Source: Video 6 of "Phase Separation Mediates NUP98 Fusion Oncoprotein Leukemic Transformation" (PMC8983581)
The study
The authors express leukemia-associated NUP98 fusion oncoproteins, the products of chromosomal translocations, in cultured cells and mouse blood progenitors. They ask how these proteins are organised in the nucleus and whether this relates to gene expression and cell transformation. NUP98 fusion proteins were already known to collect in nuclear spots (puncta).

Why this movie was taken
It belongs to the part testing fusion proteins other than the main one, NUP98-HOXA9. A live human HEK293T cell expresses NUP98-LNP1, which joins the disordered, FG motif-rich N-terminal part of NUP98 to a histidine/arginine-rich region of LNP1 of unknown structure and function. Green is monomeric EGFP fused to this protein, so brightness reports where it is and how concentrated. No DNA or other marker is described for this movie. Single panel, confocal time-lapse, 1.2 s per frame, 230 frames; the printed clock (mm:ss) runs from 00:00 to 04:34. Whether frames are single planes or projections, and the scale bar length, are not stated.

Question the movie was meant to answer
How do the green-labelled structures behave over several minutes, in position, shape, size, number and relation to one another?

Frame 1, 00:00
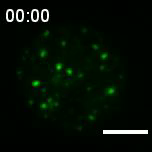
This HEK293T cell has gathered NUP98-LNP1 into many separate puncta. About two to three dozen are scattered through a roughly round region that is probably the nucleus, although no DNA marker confirms it. In normal cells, the FG-rich part of NUP98 helps build the permeability barrier of the nuclear pore, where its disordered chains cohere through many weak FG contacts. The fusion keeps those sticky repeats but lacks NUP98's C-terminal pore-anchoring part, so the protein can probably self-associate in the nuclear interior. What the LNP1 region adds, perhaps charge-based binding by its arginines and histidines, is unknown.

The EGFP tag shows protein strongly enriched in the puncta over a faint surrounding pool. Roughly ten puncta are bright and the rest dim, which could reflect differences in size, protein content or depth relative to the focal plane. Most look compact, but the smallest are near the resolution limit, so their roundness says little about their material state. Several lie close together, including a central pair and a small cluster near one edge, but they remain distinct.

One frame cannot separate liquid-like condensates from solid aggregates or assemblies tethered to chromatin. The movie will test whether the puncta wander, stay anchored, or meet and merge into rounded bodies.

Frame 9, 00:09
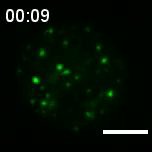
The puncta are mobile within seconds, and part of that motion appears shared. Those on one flank move up, those at the top shift right, those on the opposite flank move down and the lowest move left, while the central ones stay near their places. This pattern suggests the probable nucleus is turning clockwise by a few degrees, perhaps with the whole cell, and carrying the puncta with it. Nuclear rotation is known in cultured cells but usually slower, so rocking of a loosely attached cell is also plausible.

Some movement is local. The two bright central puncta draw closer without joining, and the second stretches after a faint body appears beside it. That could be a small punctum touching or joining it, or just overlapping along the optical axis. Other dim puncta fade or sharpen, probably by changing depth.

No clear fusion is visible yet. Motion relative to neighbours argues against a rigidly fixed array, but does not establish liquidity.

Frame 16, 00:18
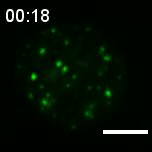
The NUP98-LNP1 puncta keep jostling and changing neighbours, but no merger can be established. The two bright central puncta shift together by most of a punctum width, about twice the upward drift shared by the puncta as a whole, and stay the same short distance apart. Something may be holding them together, such as shared chromatin or weak surface contact, or the nucleoplasm around them may simply be moving. The second one, stretched earlier, now looks more compact. It could have absorbed the faint body beside it, or that body could have changed depth.

Two puncta on the opposite flank move differently from each other and end up closer, still separate. Their relative motion probably reflects thermal diffusion hindered by chromatin. That flank no longer moves down as a unit, although the other flank still rises, because a further clockwise turn of about two degrees is now mixed with upward drift and local motion.

In the peripheral cluster, one punctum brightens amid dim companions. Coalescence is possible, but refocusing or overlap explains this equally well.

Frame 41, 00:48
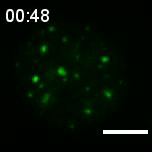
NUP98-LNP1 puncta now appear to coalesce, the first strong sign of liquid-like behaviour. The two central puncta, separate at 00:18, touch within about four seconds and then travel as one body, larger than either was; the signal around them stays roughly constant, so neither has simply left focus. It stays elongated and its long axis keeps changing direction, so it may be tumbling, with its two halves joined but not fully blended. Contact is therefore quick, but rounding is slow or incomplete, as expected for a viscous or partly gel-like condensate, or for two puncta stuck together.

The close pair on the upper right flank gives a clearer case: it remains two puncta until about 00:29, is one elongated body by 00:30 and becomes compact by about 00:45. Surface tension, arising from cohesion among FG repeats, probably drives this rounding over some fifteen seconds; overlap in depth is less likely because the pair does not separate again.

In the peripheral cluster, the bright punctum dims into an elongated patch, which could be merging or defocus.

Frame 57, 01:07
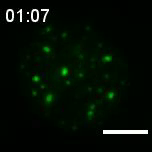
The merged NUP98-LNP1 body at the centre is now relaxing toward a rounder shape, which supports coalescence over two puncta merely stuck together. It is clearly elongated until about 00:57, then becomes more compact and bright by 01:03, with slight lengthening again at 01:07. Rounding thus takes tens of seconds after contact, so its contents can probably flow, but viscously; my earlier "incomplete" was partly just slow. A tilt toward the optical axis could mimic some of this.

Proximity alone does not cause fusion: a small punctum beside it stays separate throughout, perhaps kept apart by chromatin or depth.

The upper-flank punctum changes its long axis without settling into a sphere, suggesting tumbling or deformation. The patch in the peripheral cluster becomes brighter and more compact, by refocusing or by rounding. Near the lower edge, a punctum gains a distinct neighbour from about 01:01. Fission is possible, but a dim punctum entering focus is more likely.

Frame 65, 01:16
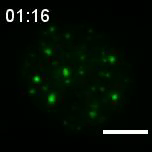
The NUP98-LNP1 puncta keep moving without any clear new merger. Most drift rightward together, probably carried by nuclear or cell movement, but by unequal amounts. Two small puncta on the left flank move apart instead, one against the drift, so local motion through the nuclear interior persists.

The merged central body fluctuates between elongated and more compact and is elongated again at 01:16. My earlier claim of steady rounding was too strong: slow relaxation, tumbling and a partly gel-like interior all remain possible. Its small companion swings around below it but never joins.

The wide punctum on the upper right becomes compact by about 01:12, and a dim neighbour separates beside it by 01:15. A small piece may have pinched off, but two overlapping puncta drifting apart is likelier, so elongation alone does not prove fusion.

In the lower pair, the upper punctum fades near its original place while the other does not brighten, suggesting it leaves focus rather than being absorbed.

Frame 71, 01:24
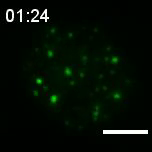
The peripheral group of NUP98-LNP1 puncta near the lower edge opens into a row of three. Its brighter member gains a dim neighbour below from about 01:20, and the punctum above, which had faded, is distinct again by 01:24. That return supports the earlier reading that it left focus rather than being absorbed. The middle body dims as the lower one appears, so a piece may have budded off, but overlapping puncta separating or shifting in depth is likelier. What looks like a single punctum here can therefore be several, which weakens any claim of merging in this cluster.

The merged central body is compact around 01:21 and slightly elongated along a tilted axis at 01:24, without splitting. Its small companion moves farther away, so no lasting contact holds them together.

Rightward drift continues, but unequally. The two small left-flank puncta that had separated now approach slightly, as expected for random local motion rather than directed transport.

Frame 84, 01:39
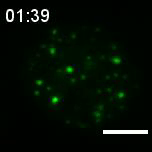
A small NUP98-LNP1 punctum has probably coalesced with the bright one on the upper right flank. It closes in from the left and nearly touches at 01:28 to 01:31. By 01:34 only one elongated body remains, and it is still wide at 01:39. FG-repeat cohesion could join them on contact and then round them slowly, as at the centre, but overlap in depth remains possible: a dim neighbour emerged here around 01:15, so the two may simply be crossing again.

The merged central body, still elongated at 01:26, stays mostly compact from 01:28 onward, apart from brief widening at 01:34, and becomes brighter. This favours slow relaxation over two halves merely stuck together, although the brightening could be refocusing. Its small companion remains separate nearby.

The three lower-edge puncta jostle but are still distinct at 01:39, so close packing has not led to merging there. Unequal drift continues, with the lower right punctum moving outward most, consistent with local motion superimposed on nuclear or cell movement.

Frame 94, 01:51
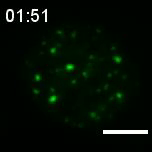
The merged central NUP98-LNP1 body lengthens again, so my reading that its compact shape at 01:39 favoured slow relaxation was too confident. It stays compact until about 01:43, widens by 01:45 and is clearly elongated at 01:48 to 01:51, over a minute after contact. An elongated, viscous or partly gel-like body that tumbles, looking compact when seen end-on, would explain this. Deformation by surrounding chromatin is also possible, as is a further small punctum joining it, though none is seen arriving.

The upper right body has not split since its probable merger, but it remains lopsided and keeps changing outline. That supports lasting contact without showing full blending.

Elsewhere, a small punctum comes close to the bright one on the lower left flank yet stays distinct. At the lower edge, the uppermost of the three fades to a blur, probably leaving focus. The shared rightward drift has largely stopped, while the left-flank pair moves apart, so local motion continues without it.

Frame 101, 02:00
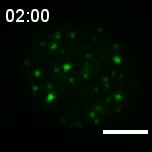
The NUP98-LNP1 puncta keep moving and regrouping, with no clear new merger. The strongest local approach is on the upper left flank, where the bright punctum moves outward as the dimmer one above it moves inward. Their gap nearly halves, fairly steadily, yet they remain distinct. On the right, two small puncta also converge into a close pair without joining. Such opposed movements probably reflect random diffusion in a chromatin environment that hinders it.

Some motion is shared again: most left-flank puncta rise, the bright ones on the opposite flank sink slightly and the centre shifts left, suggesting slight clockwise turning plus drift of the nucleus or cell.

The merged central body stays single and mostly elongated while its tilt varies, becoming slightly more compact and lopsided by 02:00. That fits tumbling or slow deformation better than rapid rounding. At the lower edge, all three puncta are distinct again, so the blurred one had probably left focus rather than dissolved or merged.

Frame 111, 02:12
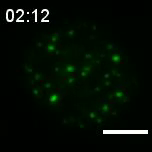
The merged central NUP98-LNP1 body abruptly loses about 40% of its signal, mostly between 02:02 and 02:05, and stays compact and dim, at about the level of one of its two original puncta. It may have dropped out of the focal plane, as the bright left-flank punctum seems to do while fading steadily, but most other puncta keep their brightness. One of two merely stuck halves may instead have come away in depth, which would undo the apparent early merger. Its compactness here is therefore not evidence of rounding.

The nucleus, or the whole cell, turns counterclockwise by about three to four degrees, mostly in the last few seconds: top puncta shift left, left-flank puncta descend, lower ones move right and right-flank ones rise slightly. This reverses part of the net clockwise turn so far, so the turning is not steady. The central body moves rightward against it.

At the lower edge, the uppermost punctum brightens and moves well away from its two neighbours, so their long proximity did not reflect lasting attachment. The close right-hand pair persists without merging. Right of centre, a diffuse streak resolves into a dim body next to a small punctum; contact is possible, fusion unproven.

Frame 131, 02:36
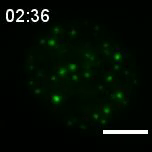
A close pair of NUP98-LNP1 puncta on the right flank has probably coalesced. Two bodies at 02:12 are one by about 02:15, and this one stays single and grows brighter through 02:36. FG-repeat cohesion could join such small puncta within seconds, although one leaving focus while the other sharpens cannot be excluded.

Beside the merged central body, a large punctum that was a diffuse haze by about 02:15 starts to sharpen near 02:24 and is a compact body by 02:36. A punctum moving up or down into focus explains this better than new condensation, and haze lay on this side of the central body from the start. The two now have nearly equal signal, each less than one original central punctum had, so the newcomer could also be a half of the merged body that had come away in depth. Right of centre, the dim body next to a small punctum blurs away while its neighbour gains little, favouring loss of focus over fusion.

The brightest lower-left punctum, elongated until about 02:27, becomes rounder by 02:32; relaxation or tumbling would both fit. On the upper left, the pair that approached by 02:00 moves apart, as expected for random motion without attraction at a distance.

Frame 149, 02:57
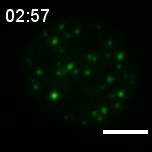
The NUP98-LNP1 puncta still approach closely and part again. On the upper left flank, the bright punctum and its neighbour come within about one and a half punctum widths, centre to centre, at about 02:46, then separate beyond their original spacing by 02:57. They may have passed at different depths, or chromatin may have kept them apart; actual contact is not seen, so this does not show that touching puncta fail to fuse.

At the centre, one of the two large puncta fades into haze from about 02:43 as a small punctum comes alongside. The small one stays distinct without brightening, so loss of focus is more likely than absorption, though dissolution remains possible. A dim body right of centre reappears around 02:50, supporting the earlier loss-of-focus reading, then fades again; its neighbour briefly widens, so late joining is possible.

The lower-edge trio draws closer but remains three. Top puncta shift right, left-flank ones rise and lower ones move left and up, consistent with a clockwise turn of about three degrees plus upward drift of the nucleus or cell.

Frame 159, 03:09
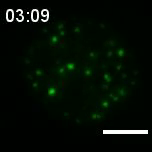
Two NUP98-LNP1 encounters could be coalescence here, but neither is settled. To the left of the main central punctum, a small punctum and the haze beside it give way to one sharper body by 03:06 to 03:09. That haze was the large punctum that faded earlier, so it may have joined its neighbour or simply come back into focus. Right of centre, a close pair blurs into one body around 03:00, yet a dim partner shows again at 03:07, so overlap or loose contact fits better than complete fusion.

On the right flank, a punctum compact at 03:03 becomes clearly two-lobed by 03:09. A second body may be joining it or emerging from behind it.

In the lower-edge trio, the bright member moves away while the other two, after closing and parting, end nearly touching, again showing no lasting attachment. Many puncta drift upward by unequal amounts, consistent with nuclear or cell movement plus local motion. The main central punctum's small companion vanishes by 03:00, through defocus or possibly absorption.

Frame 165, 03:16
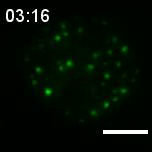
Two close NUP98-LNP1 pairs may have coalesced. On the right flank, the body that was two-lobed at 03:09 becomes one compact punctum by about 03:13 and stays so through 03:16. FG-repeat cohesion and surface tension could round such a small body within seconds. It does not clearly brighten, though, so one lobe may have turned behind the other. In the lower-edge trio, the nearly touching pair looks single by 03:15 to 03:16, but its dim member was fading beforehand, so loss of focus is as likely as joining.

Other contacts are transient. The main central punctum and its left neighbour appear to touch around 03:12 to 03:13, then part again, while the upper-left pair nearly meets at 03:13 to 03:14 before its gap reopens. Passing at different depths or restraint by chromatin could prevent fusion.

Top puncta move right and most left-flank ones rise, but upper-right ones rise too, so slight clockwise turning would need added upward drift and local motion.

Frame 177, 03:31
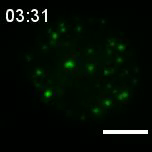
Two central NUP98-LNP1 puncta coalesce, giving the most convincing fusion so far. The main punctum and its smaller left neighbour are separate until 03:22, joined by a neck at 03:24, a continuous rod at 03:26, then a shorter, thicker body by 03:28 and a compact, still oval one at 03:31. The body's signal matches the sum of the two, and its length-to-width ratio falls from about 2 to about 1.4 within seven seconds of contact. Thickening while shortening suggests that surface tension, probably from FG-repeat cohesion, is pulling the contents together; tilting alone explains it less well. This implies liquid-like flow, so the slow relaxation I inferred at the centre earlier should not be taken as typical. A dim companion disappears just before contact, by joining or by leaving focus.

On the right flank, the punctum that seemed to form from a close pair by 02:15 resolves into two around 03:22 to 03:26, more likely through separation of touching or overlapping bodies than fission; this weakens fusion calls based on compactness alone. Lower on that flank, two puncta converge and now touch, still visibly two-lobed. The upper-left pair nearly touches at 03:21, then separates again.

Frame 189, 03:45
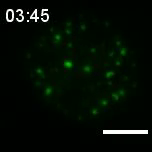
The fused central NUP98-LNP1 body stays single, with the signal of both parents, but its rounding is incomplete. After its quick early contraction it remains oval, with a length-to-width ratio of about 1.3 to 1.6, until about 03:41, and is only somewhat more compact at 03:43 to 03:45. This still supports true coalescence, with fast flow at first and then a slow or resisted approach to a sphere, as viscosity, surrounding chromatin or a partly gel-like interior would give.

The touching pair on the lower right flank parts, touches again at 03:36 and is clearly separate by 03:39 to 03:40. Contact was therefore loose, or the two overlapped in depth. Its inner member is then approached by a small dim punctum and becomes elongated by 03:43, a possible new joining. On the right flank, the two bodies that had resolved around 03:24 stay close, looking two-lobed, until about 03:44 and form one brighter, elongated body at 03:45. This is a likelier coalescence, though only just begun, and it follows some twenty seconds of near-contact, so touching and fusing are separate steps here.

Top puncta move right, right-flank ones down, lower ones left and left-flank ones slightly up, so the nucleus or cell is turning clockwise by about three degrees.

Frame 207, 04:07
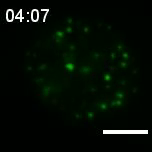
The right-flank pair has probably coalesced. The elongated body it formed at 03:45 rounds within about seven seconds and stays single, bright and compact through 04:07, as expected if FG-repeat cohesion lets the NUP98-LNP1 contents flow together. An end-on view is still possible, but less likely over this long, and this is the first time the two have stayed united since they resolved.

The fused central body also stays single, but it is oval from 03:49 to 03:58 and lopsided by 04:07. Tumbling, viscous deformation or surrounding chromatin could explain this. A growing haze above it may be another punctum approaching from a different depth. Its right neighbour comes nearer and sharpens until about 03:56, then blurs without touching.

On the lower right flank, the inner punctum that lengthened at 03:43 resolves into two, so that possible joining was more likely overlap or loose contact.

The clockwise turn continues by about four degrees. Left-flank puncta blur while most right-flank ones stay sharp, perhaps because the nucleus or cell is also tilting.

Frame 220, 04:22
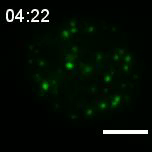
Three neighbouring NUP98-LNP1 puncta on the lower right flank draw together, and some may be coalescing. The inner two look like one body by 04:18, which touches the bright punctum above it by 04:20. At 04:22 this assembly is still two-lobed, so contact is clear but mixing is not; an earlier contact here came apart.

On the upper left, the bright punctum's dim companion shrinks to a tail, then disappears. It may have been absorbed, but the survivor does not brighten, so defocus is as likely.

The fused central body changes from lopsided to compact between 04:09 and 04:14, then becomes only slightly oval, consistent with viscous relaxation or tumbling. The haze above it has not joined it. The coalesced body right of centre remains single, strengthening that call.

Clockwise turning continues by several degrees, with jitter. The lower left punctum sharpens again, so it had left focus rather than dissolved.

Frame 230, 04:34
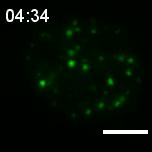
The NUP98-LNP1 pair on the lower right flank remains in contact but does not round up. The two lobes become more distinct by 04:26, look like one rod at 04:31, then show a bright lower end with a fading upper tail by 04:34. Adhesion, slow coalescence or overlap with defocus all remain possible.

The coalesced body right of centre stays compact until 04:26, then lengthens without splitting, so fused bodies can still tumble or deform. The fused central body, by contrast, becomes rounder. The haze above it resolves into a separate punctum, confirming that it was a neighbour out of focus. Its right neighbour sharpens and moves closer without touching.

Clockwise turning continues by a few degrees, probably of the nucleus or cell.

Overall, puncta move locally, often meet without merging, and sometimes coalesce and relax. This supports viscous, liquid-like condensates, but without testing molecular exchange or explaining why many contacts fail to fuse.

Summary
NUP98-LNP1 collects in many separate puncta, probably inside the nucleus, over a faint surrounding pool. Its FG repeats, which cohere weakly in the nuclear pore, probably hold the puncta together; what the LNP1 region adds is unknown. Throughout the movie the puncta jostle relative to one another, while the nucleus or cell drifts and turns. The turn is unsteady but mainly clockwise, about 25 degrees in all, with reversals of a few degrees near 02:10 and 03:25 and half of it after 03:45. Two central puncta join at about 00:22; the resulting body is often elongated, then loses about 40% of its signal at 02:02 to 02:05, so it either left focus or came apart in depth. An upper right pair joins at 00:30 and rounds by about 00:45. In the clearest fusion, two central puncta form a neck at 03:24, a rod at 03:26 and a shorter, thicker, still oval body by 03:31. A right-flank pair that looked single from 02:15 resolves into two by 03:26, then joins at 03:45 and rounds within about seven seconds. Many other close encounters part again, and about 28 puncta are detectable at both start and end.

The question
The movie answers partly. The puncta move locally within seconds, mostly without lasting direction, on top of shared motion. Corrected for that motion, a punctum typically shifts by little more than its own width in two minutes; its displacement grows more slowly than in free diffusion but reaches no ceiling, so it is hindered rather than caged. Puncta are mostly compact, elongate when they join, and sometimes relax toward round; 03:22 to 03:31 shows this best, supported by 00:29 to 00:45 and 03:45 to 03:52. Contact can end in separation (centre at 03:12 to 03:14, lower right at 03:30 to 03:40). This supports viscous, liquid-like condensates over a rigid array. Fission is never established. Individual gains and losses cannot be followed reliably, because puncta leave and enter focus (02:15 to 02:36, 04:07 to 04:34), and brightness alone confirms neither growth nor dissolution.

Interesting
First, apparent contact often fails to produce fusion, or precedes it by many seconds. Chromatin or a resistant surface may keep puncta apart, which could preserve many small condensates; chromatin is thought to retard coalescence of nucleoli (PMC8613291), and condensates in other nuclei also move subdiffusively (PMC12254321). I am fairly sure that some pairs part, but not that they truly touch. Fast three-dimensional imaging with a DNA label, then chromatin loosening, would test this.

Second, joined bodies contract within seconds (about 7 to 15), yet some then stay oval: the central one for most of the next forty seconds. They may be viscous, partly gel-like, or deformed by chromatin; tumbling is the main alternative. My confidence is moderate. Photobleaching part of a punctum, measuring relaxation against size, and mutating the FG repeats or the LNP1 histidines and arginines would separate these.

Third, puncta share a turn that reaches about 12 degrees in the last 49 seconds. The nucleus may be turning through cytoskeletal forces, or the whole cell may be moving; stage drift could add translation but not this turn. I am fairly sure of the shared motion but not its source. Labelling the nuclear envelope and plasma membrane, then inhibiting actin or microtubules, would tell.

